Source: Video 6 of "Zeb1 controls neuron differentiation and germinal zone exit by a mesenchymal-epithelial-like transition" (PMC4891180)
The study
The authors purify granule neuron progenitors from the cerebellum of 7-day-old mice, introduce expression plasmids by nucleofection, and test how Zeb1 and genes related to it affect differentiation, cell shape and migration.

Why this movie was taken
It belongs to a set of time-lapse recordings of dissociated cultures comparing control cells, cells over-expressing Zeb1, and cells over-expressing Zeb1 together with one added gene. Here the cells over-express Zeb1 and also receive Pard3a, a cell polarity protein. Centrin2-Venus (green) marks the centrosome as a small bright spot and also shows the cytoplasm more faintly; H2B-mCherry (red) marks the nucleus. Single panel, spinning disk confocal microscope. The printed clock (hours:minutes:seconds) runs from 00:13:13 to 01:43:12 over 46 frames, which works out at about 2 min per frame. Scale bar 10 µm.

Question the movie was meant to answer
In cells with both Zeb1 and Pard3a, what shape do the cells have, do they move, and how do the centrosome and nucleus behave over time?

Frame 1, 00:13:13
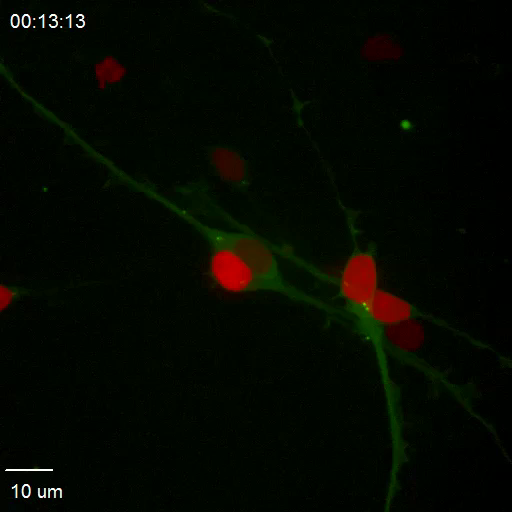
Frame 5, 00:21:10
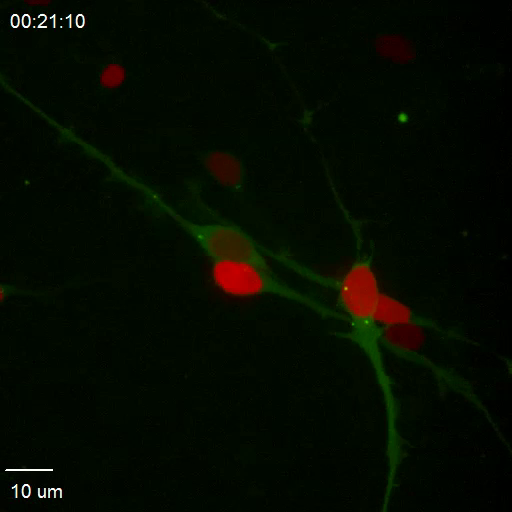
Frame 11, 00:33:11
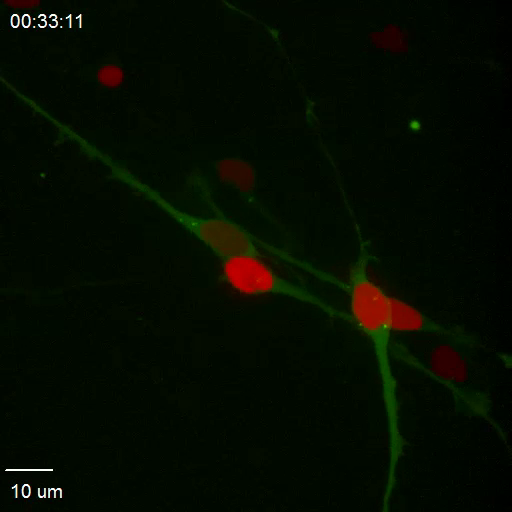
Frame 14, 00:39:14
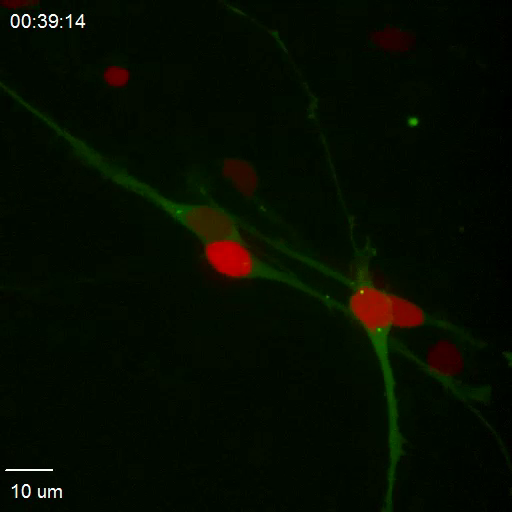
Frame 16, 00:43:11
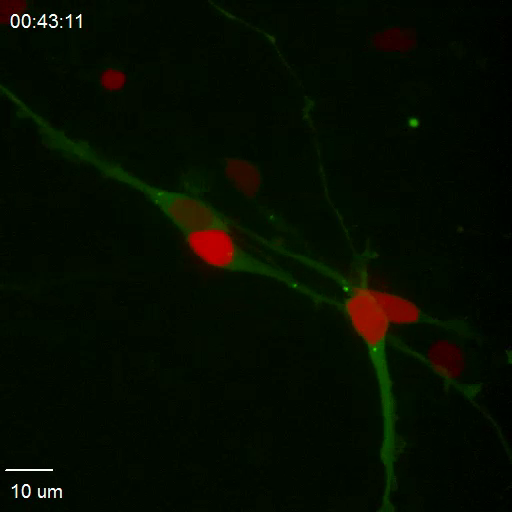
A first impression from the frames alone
The bright neuron's compact centrin spot can be traced back to the cluster, about 30 µm from the nucleus it finally joins. Seen: a small Centrin2-Venus spot lies at the base of the cluster's thick process at 00:13 and stays near there until about 00:33. From 00:35 it runs along the lower process in steps, with pauses and a brief reversal, and reaches the edge of the bright nucleus by 00:55-00:57. Notes picked up only the later part of this path. Inference: if it is this neuron's centrosome, the centrosome had sat near the far end of the process and homed back a very long way, the reverse of the usual first stroke (known: the centrosome normally stays within several µm ahead of the nucleus). Alternatives are retrograde transport of a centrin particle, or two spots joined wrongly where the cells overlap at the cluster. The later jump out and return (01:33-01:43) suits a mobile centrosome but does not prove it.

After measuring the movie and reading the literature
A roaming centrin spot runs to the nucleus
In one nerve cell of one movie, a small centrin-labelled spot travels about 18 to 22 µm along a process to a nucleus, but one view with one marker cannot tell a returning centrosome from a separated centriole, a stray particle or a spot of another cell.

The tests that would settle the biology cannot be run on this movie. Ownership needs a z-stack or a single-cell membrane label; identity needs a second centriole marker. What follows is one event in one cell.

In migrating granule neurons the centrosome usually moves a short way into the leading process and the nucleus follows. Here a small Centrin2-Venus spot does the opposite. Measured against the bright nucleus, which removes stage jitter, it lies 19.3 µm from the nuclear edge at frame 13, comes in to 12.8 µm, drifts out to 17.3 µm, and reaches 0.9 µm at frame 23. Other bright spots are at least 5.1 µm away. Back to frame 8 (23.1 µm) the link is probable. Before that it is weak: the spot fades in frames 3 and 4 and is missing in frame 7, so the 27.5 µm start is uncertain.

Is it this neuron's centrosome? A faint green structure overlies the nucleus early, and late in the movie a faint structure sits beside it while the compact spot lies 1.5 to 6.7 µm away. That suggests a second centrin body stays at the nucleus. But a cluster nucleus shows similar faint dots although its cell has its own centrosome, and the compact spot is the brighter one, as a main centrosome would be.

Two spots in one cell are not peculiar to this neuron. The pale neighbour shows two, 9 to 15 µm apart, early and late. I cannot show that its outer spot travels inward: the gap closes by 10 µm in a single frame, and a weak spot remains behind. In the control movie, one of two cells enlarged has two unequal spots up to 8.3 µm apart, which is well short of the distance here. No inward run was seen in any of four other movies, not exhaustively tracked. Spots far from a nucleus in Videos 5 and 7 have uncertain owners.

The best reading is a mobile centriole or centrin particle in the bright neuron (about 50%); the main centrosome returning and a spot of an overlapping cell are about 25% each. Cause is untested.

In the text read and in Figures 5 and 7, the source paper does not mention this; other figures were judged by caption. The same group calls the Centrin2 spot the daughter centriole, loosely attached, and a review describes one centriole moving alone in other cells. What remains new is a single long inward run. It is a caution: one centrin spot need not be the whole centrosome.

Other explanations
1. The bright neuron's sole or main centrosome returning from about 19-23 µm out (first reader's inference), about 25%. For: compact, brighter than the faint structure, ends at the nucleus and stays there; the faint structures may be Golgi, bleed-through or autofluorescence. Against: possible second structure at the nucleus; two-spot cells elsewhere (one pale neighbour, one control).
2. A spot of another cell whose process overlaps the lower process, about 25%. For: bundled processes; in frames 1-6 the spot lies on or beside another cell's bright cytoplasm. Against: stays with the bright nucleus and its cone F22-46. Not testable in one flat view.
3. Two spots joined wrongly (a question about the track, not the cause): about 30% for frames 1-8, under 5% for frames 13-23.
4. Noise, drift, compression or duplicate frames: under 2%.
Centriole versus non-centriolar particle cannot be separated without a second marker.

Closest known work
Nearest opened: PMC4289176, same cell type and group. Same: calls the Centrin2-labelled spot of earlier imaging the daughter centriole, mainly cytoplasmic with limited attachments, distinct from the ciliated mother centriole. Differs: the passages read describe forward movement into the proximal leading process. Left as new: one 18-22 µm inward run of a centrin spot.
PMC10959756 (opened): review; one centriole can move independently of its partner (citing Piel 2000; fly neuroblasts; worm dendrites, where travel is outward). No granule-neuron case in the passages read.
PMC4522564 (opened): cortical interneurons; centrosome can enter the leading process (longest nuclear-centrosomal distances in cells on cortical axons, mean value 9.9 µm), and in N-cadherin-deficient cells moves between front and rear of the nucleus. Shorter distances.
PMC5331215 (opened): same probes in granule neurons; randomised centrosome movement after drebrin loss, no two-spot event in the passages read.
PMC11310688 (opened): granule cells; weaker nucleus-centrosome coupling without Nesprin-2.
Umeshima 2007 (PMC2000450) and Piel 2000 (PMC2175166) are probably closer but could not be opened, so novelty against them is untested.

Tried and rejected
The first nuclear segmentation failed (threshold too high) and was replaced by a red/green ratio mask. A straight kymograph mixes in cluster spots and shows the path only roughly; hand-checked coordinates were used. Withdrawn: the earlier claim that the pale neighbour's second spot travels in to meet its main spot. The separation drops from 10.9 to 0.9 µm between frames 7 and 8, about 5 µm/min, faster than any other step; a weak spot remains at the old place in frame 8, so these may be different spots. In Video 3, frame 43 (17.6 µm) is a mis-pick and frame 1 (7.2 µm) is doubtful. Eight literature searches showed no report of a long inward centrin run in granule neurons, in titles and opening lines only.

